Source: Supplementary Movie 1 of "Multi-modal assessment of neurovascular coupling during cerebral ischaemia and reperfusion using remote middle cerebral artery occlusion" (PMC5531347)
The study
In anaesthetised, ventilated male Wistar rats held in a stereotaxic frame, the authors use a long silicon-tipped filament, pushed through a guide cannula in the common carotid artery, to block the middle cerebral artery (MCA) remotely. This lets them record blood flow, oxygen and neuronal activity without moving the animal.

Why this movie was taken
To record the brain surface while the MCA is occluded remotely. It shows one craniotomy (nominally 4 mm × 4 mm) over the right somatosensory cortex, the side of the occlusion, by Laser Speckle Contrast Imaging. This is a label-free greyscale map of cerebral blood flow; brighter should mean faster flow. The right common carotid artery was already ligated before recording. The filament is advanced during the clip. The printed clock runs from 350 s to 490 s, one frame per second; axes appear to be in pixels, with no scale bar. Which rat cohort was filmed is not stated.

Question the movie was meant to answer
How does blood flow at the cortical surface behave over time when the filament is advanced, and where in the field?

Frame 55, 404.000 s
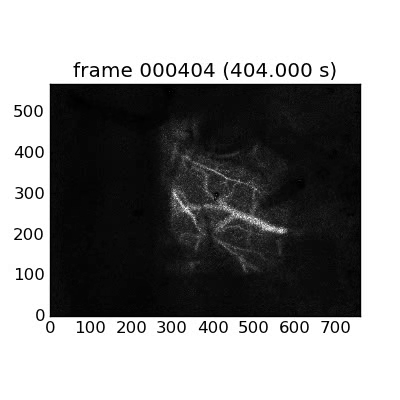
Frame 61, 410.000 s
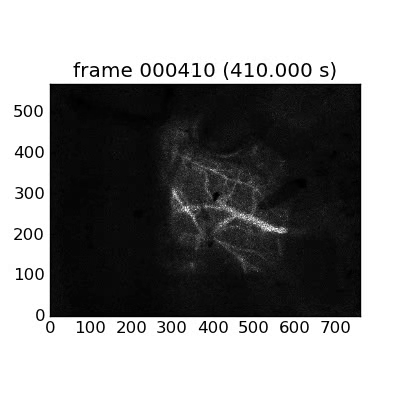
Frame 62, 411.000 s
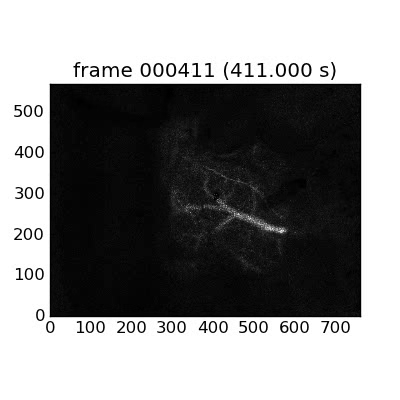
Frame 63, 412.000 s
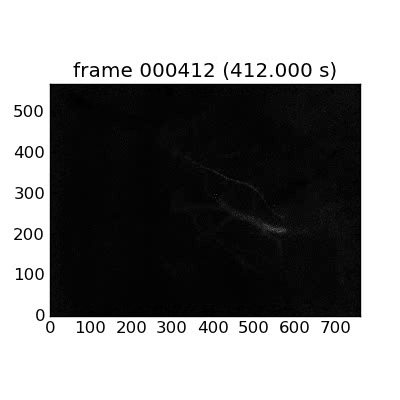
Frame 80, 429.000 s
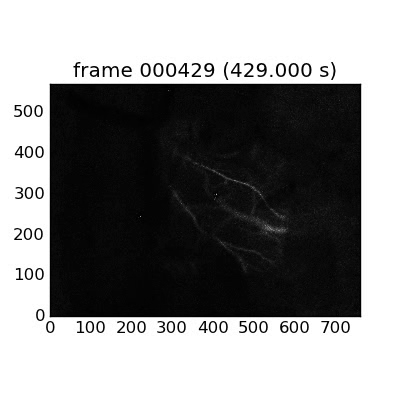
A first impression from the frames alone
The slender vessel may be caught passing through flow reversal, with a low-flow point moving along it. Frames: at 410 s the vessel is strongest in its stretch toward the thin-end side and weak toward the thick-end side. At 411 s its thin-end extremity is largely lost while the middle remains. At 412 s the thick-end side is traceable. By 418 s the whole course is strengthening, including the former weak end. Inference: if flow reversed, each stretch should pass through low speed, and the stagnation point should shift from the thick-end side toward the MCA side. Speckle contrast reports speed without direction, so reversal would look like a dip and regrowth. Simple dimming followed by refilling in the original direction is not excluded, and only a few frames cover the transition.

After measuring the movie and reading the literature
Artery's supply end seems to switch during stroke
In one thin brain-surface artery of one rat, blocking the middle cerebral artery moves the fastest flow from one end towards the other, as expected if a neighbouring artery now feeds it backwards; direction was not measured, and the suspected travelling low-flow point is not seen.

First, what failed. The suspected low-flow point moving along the slender vessel was not seen in the one occlusion filmed. Every stretch reached its minimum at frames 63-66 and recovered together, the far right end leading by one or two seconds. An apparent drift vanished when the display floor was subtracted. Synthetic stopped gaps placed in frames 63-68 were always located, so the measure was able to find one, though not one passing within a frame or blurred by compression. Direction cannot be tested at all: speckle has none, and no tracer or line scan exists.

What remains is a change of profile in that one vessel. Before occlusion it is fast on the left and nearly lost in the tissue on the right. During occlusion its contrast peak moves from px 34 to px 74, and two of its twelve bins, both at the right end, become faster than before (x1.10 and x1.44) although the tissue beside them slows. Skull controls exclude display gain. At 411 s the left end has lost more than the right, as the first reader wrote.

Other counts restrain this. No bin of the lower vessel, its side branch or the trunk exceeds its former level. The side branch flips its gradient but the lower vessel does not, and the tissue itself is better preserved to the right. A regional gradient therefore explains part of the pattern, but not the absolute rise.

I infer that the vessel is a pial artery whose supply changed from MCA to ACA, about 70% likely. The paper's two-hemisphere views would put the midline to the right, if this movie shares their layout.

Movie 2, probably the same animal, shows the change undone on the one reperfusion. The right half fades and a stable gap remains at px 80-90, with contrast 0.04±0.09 of its occlusion value between stretches at 0.29 and 0.38. Two opposed streams meeting there would look like this. In the first six frames the gap lies relatively nearer px 64-72, but one of those frames disagrees and raw speed there was not low. It is a lead, not a result.

The source paper reports the drop and rebound and suggests collateral recruitment; none of the figures or supplementary pages opened follows flow along a vessel. The nearest paper opened measured this reversal directly in rats, and mouse work measured the switched gradient. The reversal is known and here only inferred; only the settling of the meeting point on reperfusion might be new. Line scans at px 40, 70, 85 and 110 during withdrawal would decide it.

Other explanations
1. Dimming and refilling in the original direction (about 15%). For: near-synchronous minima and recovery. Against: does not explain the absolute rise at the formerly weakest end, or Movie 2.
2. Regional gradient alone, better perfusion nearer the presumed midline (about 12%). For: tissue beside the vessel (0.36-0.80) and trunk (0.21-0.49) ratios also rise rightwards; the lower vessel's change fits it. Against: only the slender vessel exceeds 1.
3. Visibility: bright tissue hides the right stretch before occlusion (about 3% as the whole story). Against: raw core also rises there.
Not exclusive of the best explanation: reversal only to the left of a former meeting point near px 80-100; the Movie 2 gap favours this form. The 1 s average and compression may create the apparent left-to-right order at 411 s but not the plateau change.

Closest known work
Nearest: PMC7067739 (passages opened): rats, distal MCAO, speckle plus two-photon. ACA-MCA anastomoses have absent or low flow before stroke, are visible immediately after, and line scans show reversed direction. Same behaviour, with direction measured. Differs: distal ligation plus bilateral CCA ligation; no second-scale transition or reperfusion in passages read.
PMC11526934 (passages opened): mice, two-photon; MCA branches reverse and the velocity gradient along them switches ends. Permanent occlusion; the authors expect but do not test loss of retrograde flow on recanalization.
PMC4770060 (passages opened): rats, proximal MCAo; anastomoses apparent after but not at baseline.
PMC10621965 (passages opened): simulation; watershed shifts towards MCA territory.
Left as possibly new: only the second-scale settling of the meeting point on reperfusion, one event.

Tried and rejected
A minimum drifting from px 99 to about 62 in frames 62-68 of Movie 1 was rejected: wide bootstrap ranges, and flat within noise after floor subtraction. Display rescaling was rejected with skull controls; field drift is below 1 px in both movies. Synthetic gaps show the null could detect a stopped gap of 8 px or more lasting a frame. A flip in all slender vessels was rejected: the lower vessel keeps its gradient sign.

